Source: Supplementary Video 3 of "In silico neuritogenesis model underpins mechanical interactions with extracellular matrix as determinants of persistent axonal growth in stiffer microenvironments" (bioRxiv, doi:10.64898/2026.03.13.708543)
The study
The authors build a coarse-grained computer model of neurite growth through extracellular matrix (ECM), and film axons of primary hippocampal neurons from newborn rats (P0–P2) in 3D collagen gels of 0.6, 1.2 or 2.4 mg/ml, to ask how matrix mechanics affects outgrowth.

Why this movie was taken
It shows model and experiment side by side. Left (a), simulation: grey dots are ECM particles, probably the random, spring-connected (Delaunay) matrix used to mimic collagen; yellow bead chains are neurites; the blue leading bead is the growth cone, which pulls on matrix particles through temporary links. Simulation time and length are in model units. Right (b), unlabelled neurons in collagen: 10x bright-field, z-stack projection, high-pass filtered and contrast-enhanced, so grey levels are not a marker. Cultures were imaged at days 3–5, every 2 min, for up to 4 h. No clock is printed; the collagen concentration and the length of this clip are not stated. The white bar is unlabelled (50 µm in the matching figure). The two panels may not share a time scale.

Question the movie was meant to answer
How do neurite tips move and what paths do they take through the matrix, in the simulation and in the collagen gel?

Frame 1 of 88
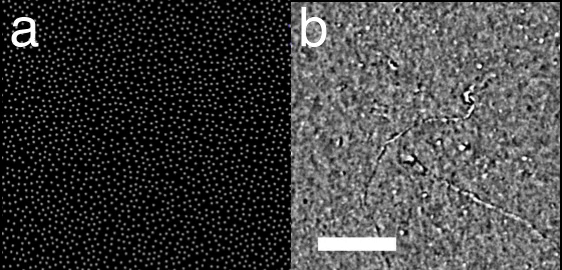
A hippocampal axon lengthens through its growth cone. There, actin polymerises at the front and flows rearward, adhesion receptors clutch the flow to matrix fibres, and myosin-driven traction advances the tip while microtubules consolidate the shaft behind. In other work, a fibre that yields under this pull gives poorer footing, while a dense mesh can obstruct the tip, so collagen concentration could alter both speed and route. The model reduces this to a leading bead that binds matrix particles briefly, pulls and lets go, trailing a chain as shaft. The comparison asks whether such transient pulling in a disordered network is enough to produce real tip movement and paths.

At the start the simulated matrix is essentially undisturbed: its particles are irregularly but evenly spread, with no chain or traction-drawn cluster among them. A faint spot at the matrix border may be the first growth cone entering.

The collagen already holds established neurites. One follows a long, bending course and ends in a thick, kinked structure, perhaps a growth cone; another runs straighter from a similar thickening. Breaks along them probably mark weak contrast rather than severed axons. No cell body is identifiable, so growth direction must come from later movement. The collagen fibres themselves are not resolved, so their deformation cannot be judged here.

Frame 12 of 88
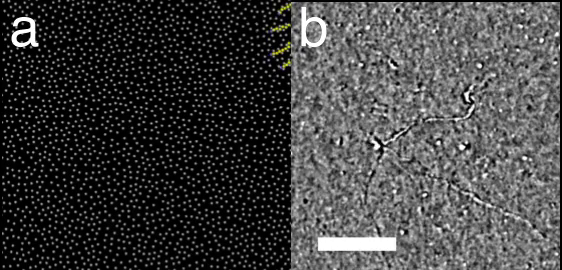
The straighter neurite declares its polarity: its thick end is a motile growth cone, advancing away from the shaft until it meets the bend of the long neurite about halfway through the interval, then edging just past it. It covers roughly 25 µm if the bar is 50 µm, leaving a thin shaft along its path, as expected if microtubules fill in behind an actin-driven front. The cone changes shape as it moves, and its pace falls by about half at the crossing, where it becomes branched. Adhesion to the other axon, a substrate competing with collagen, could hold it, but it moved just as slowly in open collagen at the start, so contact is not clearly the cause. The crossed segment gains contrast but keeps its course to within about a micrometre, so no pull on it shows. A projection cannot exclude passage at another depth.

The kinked thickening on the long neurite stays put, so my suggestion that it was a growth cone looks weak.

In the model, four chains have entered behind their leading beads, on nearly parallel, fairly straight courses. Particles close to them are already displaced by about a sixth of their spacing while the wider matrix stays still, so traction is local.

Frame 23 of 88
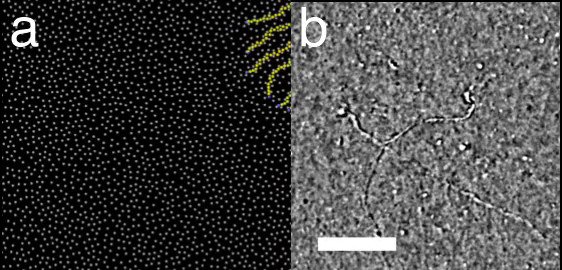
The growth cone leaves the crossed axon and continues into the collagen on roughly its original heading, gaining about 30 µm if the bar is 50 µm. The other axon was therefore at most a passing foothold: the cone neither follows it nor drags its bend along, so any adhesion was released. Its advance is uneven, with quick steps separated by near-pauses. The cone broadens, then elongates and veers, and finally turns back with a small branched tip. This fits protrusions sampling fibres, with those that grip well probably setting the next direction. The new shaft keeps those turns as a gentle wave, so it records the cone's path. The older shaft fades near the crossing, but continued outgrowth argues against severing.

In the model, the chains lengthen and become wavy, one turns sharply, and two more enter. Local, short-lived links can thus yield divergent paths. They also leave a small mark: particles near the chains sit about a quarter of a spacing from where they began and do not spring back as the tips move on, while distant particles are unmoved.

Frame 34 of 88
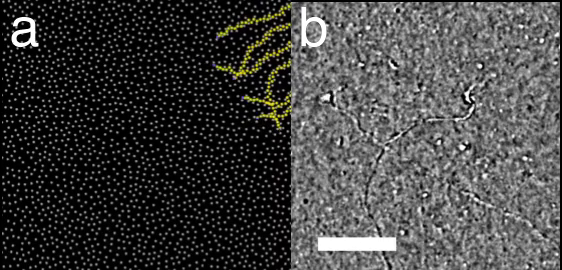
The growth cone is now reorienting more than extending: it gains only about 13 µm, if the bar is 50 µm, less than half its previous advance. Most of that comes early; the cone then spreads into a blade across its line of travel, rounds up, and reopens as a broad, pointed front with little net movement. This probably reflects lateral protrusions testing fibres before enough of them hold to support traction; a local obstruction could also stall it. The shaft behind loses contrast but keeps its path, with no retraction.

The long neurite can be followed past the bar to the field edge, opposite the stationary kinked thickening, and has held that course since the start. If its growing tip lies at this end, it is outside the field.

In the model, several chains converge, cross and continue on separate headings without bundling, resembling the real crossing. Matrix particles the tips have passed stay displaced by about a quarter of their spacing, so brief local pulls add up to a lasting but short-range strain.

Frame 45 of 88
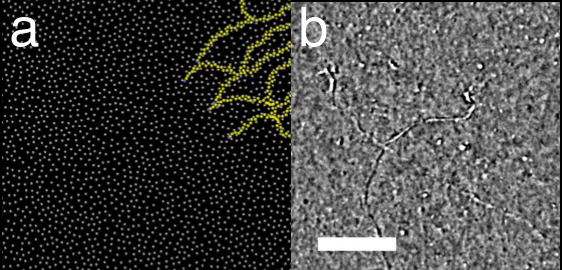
The growth cone comes out of its stall by turning: it gains about 16 µm, if the bar is 50 µm, on a course swung roughly 45° from its earlier line. It first splits into two prongs, spreads again, then draws out into a single curved blade on the new heading and forks once more. This looks like competition between protrusions, in which the one that grips best probably engages actin flow and myosin traction while its rivals withdraw. A local fibre path or obstacle could have set the turn, but neither is visible. The older shaft keeps its place, so steering remains at the tip.

The long neurite keeps its course past the bar to the field edge, undisturbed by the turn.

In the model, chains also curve at their tips: one turns back to the border, another enters from a second edge, and some meet neighbouring chains. Particles within about three to four spacings of the chains remain displaced, while those farther out barely move, so each tip strains only its own neighbourhood.

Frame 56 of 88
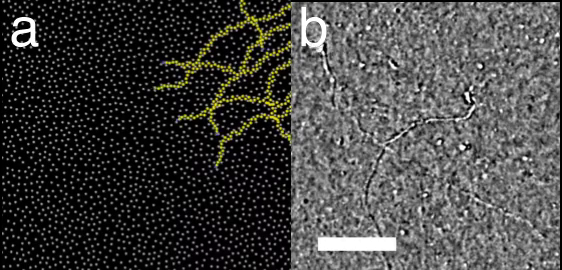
The growth cone resumes extension along the heading it chose in the last turn, still by repeated forking. For the first half of the interval it splays and regroups with only about 6 µm of net gain. It then moves forward faster, roughly 10 µm if the bar is 50 µm, and splits into two and then three prongs just before it reaches the panel label, which partly hides its front. This fits a cone that goes on testing several protrusions while traction through the better-anchored ones carries it forward, rather than one that has settled on a single process. Where the broad cone stood, a thickened segment with a small swelling remains, probably shaft being consolidated or cargo left behind. The crossed neurite keeps its course, so this advance does not visibly pull on it.

In the model, apparent forks are actually crossings: chains that had met now emerge on separate headings, one curving steeply away, while another tip turns sharply in open matrix. These contacts do not capture the tips. Since each cone is a single bead, these turns come without the protrusion and withdrawal seen in the real cone.

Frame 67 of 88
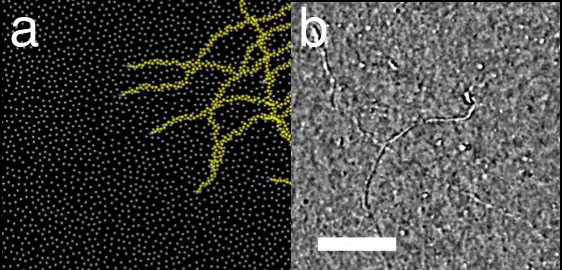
The growth cone slows again and forks at the panel label, whose open centre and margins still show much of it. It spreads to both sides, draws its front back, then holds out a side prong for a few frames and withdraws it. Only toward the end does an elongated body push ahead, for a gain of roughly 12 µm if the bar is 50 µm. This repeats the earlier stall: rival protrusions probably compete until one grips well enough to carry traction. A second swelling now marks the shaft at the base of these forks. The shaft holds its course and does not recoil, so the axon seems anchored well enough to bear the pull at its tip. Older shaft loses contrast, probably as it thins or leaves focus.

In the model, one chain now meets a neighbour and runs alongside it as a two-stranded bundle, so contact can capture a tip at least for a while. The follower moves about as fast as the leading tips, so contact redirects it without obviously slowing it. This resembles axon fasciculation, but whether the beads adhere or merely steer each other is unknown. Three tips in open matrix extend fairly straight, and a new chain enters. Particles along their paths are drawn backward, against the direction of growth, as expected if the beads pull themselves forward on the matrix.

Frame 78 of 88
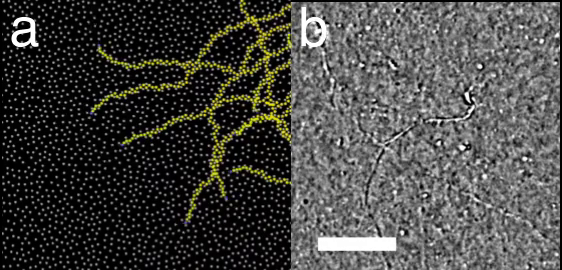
The model's two-stranded bundle proves temporary. The follower reaches the end of the shared stretch early in the interval, leaves it, and heads away from the leader at about the same speed, so my comparison with fasciculation needs weakening: contact guides a tip for a while without committing it. Another tip meanwhile advances along an older arc and thickens it, so following recurs. The steering could come from bead contact or from matrix links near the chain; the movie does not separate them. Two leading tips in open matrix bend apart and a third stays nearly straight, as expected if each tip's few momentary links set its direction. The matrix beside each path stays drawn backward by about a quarter of a spacing, so the network around older chains is no longer in its starting state and could itself steer later tips.

In collagen, the growth cone is stalled but active. Its body, visible through the open centre of the panel label, reshapes from frame to frame with almost no net advance, while side prongs reach out beyond the letter. It is probably searching for grip again, as in its earlier stalls. Its trailing shaft keeps its course without recoil, arguing against large-scale retraction; the crossed axon also holds its bend, remaining stably placed in the gel.

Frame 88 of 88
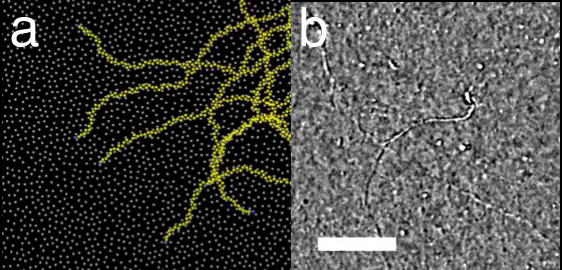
In the model, each tip keeps pulling itself forward on brief links, and heading varies much more than speed. The five tips that can be followed gain nearly equal distances, yet one turns sharply away from its old line, the former follower curves back toward the border it came from, and another zigzags. Turning therefore costs the bead little, whereas the real cone slowed while reorienting, probably because protrusions must compete before traction resumes.

The most recent entrant into open matrix reaches the end of the bundle about halfway through, and its tip becomes hard to separate from the leader's shaft. The tip on the older arc enters the bundle, and the chain from the second edge joins that arc and turns back along it, so shared routes keep being reused. Particles passed long before are still drawn backward from their starting places, so the strain lasts to the end, though it stays within a few spacings of the chains.

In collagen, the real cone edges forward by only about 4 µm, if the bar is 50 µm. The side prong fades, the body gathers at the far side of the label's open centre, and a thin protrusion emerges about 10 µm ahead in the last frames, perhaps the start of another advance. The shaft does not recoil. A gap in the crossed axon closes while its course stays the same, so the gap was weak contrast rather than severing.

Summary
A hippocampal axon extends through its growth cone, where actin flow, adhesion clutches and myosin traction probably pull on collagen while the shaft consolidates behind. The clip has no clock, so times are frame numbers; at one frame per 2 min it would span nearly 3 h. The cone advanced about 50 µm by frame 23 (if the bar is 50 µm), crossing another axon around frames 8–12 without displacing it. It stalled and reshaped itself over frames 27–34, turned roughly 45° with competing prongs by 45, and moved on, still forking, to 56. At the panel label, which hides only part of it, it forked again, pushed ahead at 67, then gained only a few µm to 88, when a thin protrusion appeared ahead. Net progress was about 105 µm, and its shaft never visibly recoiled.

In the model, chains entered by frame 12, diverged and crossed by 34–45, formed a temporary bundle by 67, and kept turning to 88. Matrix particles within a few spacings of the chains were drawn backward, against growth, by about a quarter of a spacing and stayed displaced.

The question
The movie answers this partly. In collagen, one tip moves in bursts, pausing to reshape and fork (27–40, 57–66, 68–88), and leaves a gently bent path. In the model, tips advance more evenly along wavy, sometimes sharply turning paths, crossing or briefly following neighbours (45–88). Both therefore make persistent but irregular paths, and transient links are enough for this in the model. The real cone's pauses and shape changes have no counterpart in a single bead. One axon, partly hidden late, with unresolved fibres, unstated collagen concentration and unmatched clocks, cannot validate speeds, path statistics or any effect of matrix mechanics.

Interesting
1. Two swellings about 18 µm apart stay on the shaft, one where the cone body sat as it turned (about 45–88), one at the base of its later forks (about 56–88). They could hold organelles or cone remnants and mark future branches; in cortical neurons, interstitial branches arise where the growth cone paused (Szebenyi 1998, listed in PMC5645936). Persistence is fairly certain, meaning low. Test: label mitochondria, microtubules and actin, and image for longer.

2. Model tips leave the matrix pulled backward long after passing. Tension still held by the shaft, or a network that does not fully relax, could explain this. The displacement is clear, the cause unknown. In other work, pairs of cancer cells remodel collagen irreversibly (PMC5635002), but whether this axon does is unseen. Test: remove the chains in the model and watch for recoil; image collagen by reflectance around real axons before and after blocking traction.

3. The real shaft keeps its bends while the tip advances, instead of straightening. The collagen may anchor it laterally, or its tension may be low. Moderately sure, though old shaft fades. Test: cut the axon by laser and measure recoil, with integrin blockade.

4. Model tips reuse neighbours' routes, and one later leaves (58–88), whereas the real cone crossed an axon without following it. Chain contact, local links or matrix already displaced by the leader could guide the tips. The following is clear, the cause unknown, and one real crossing is weak evidence. Test: switch off chain–chain contact in the model; score many real encounters in 3D, with axon adhesion molecules blocked.

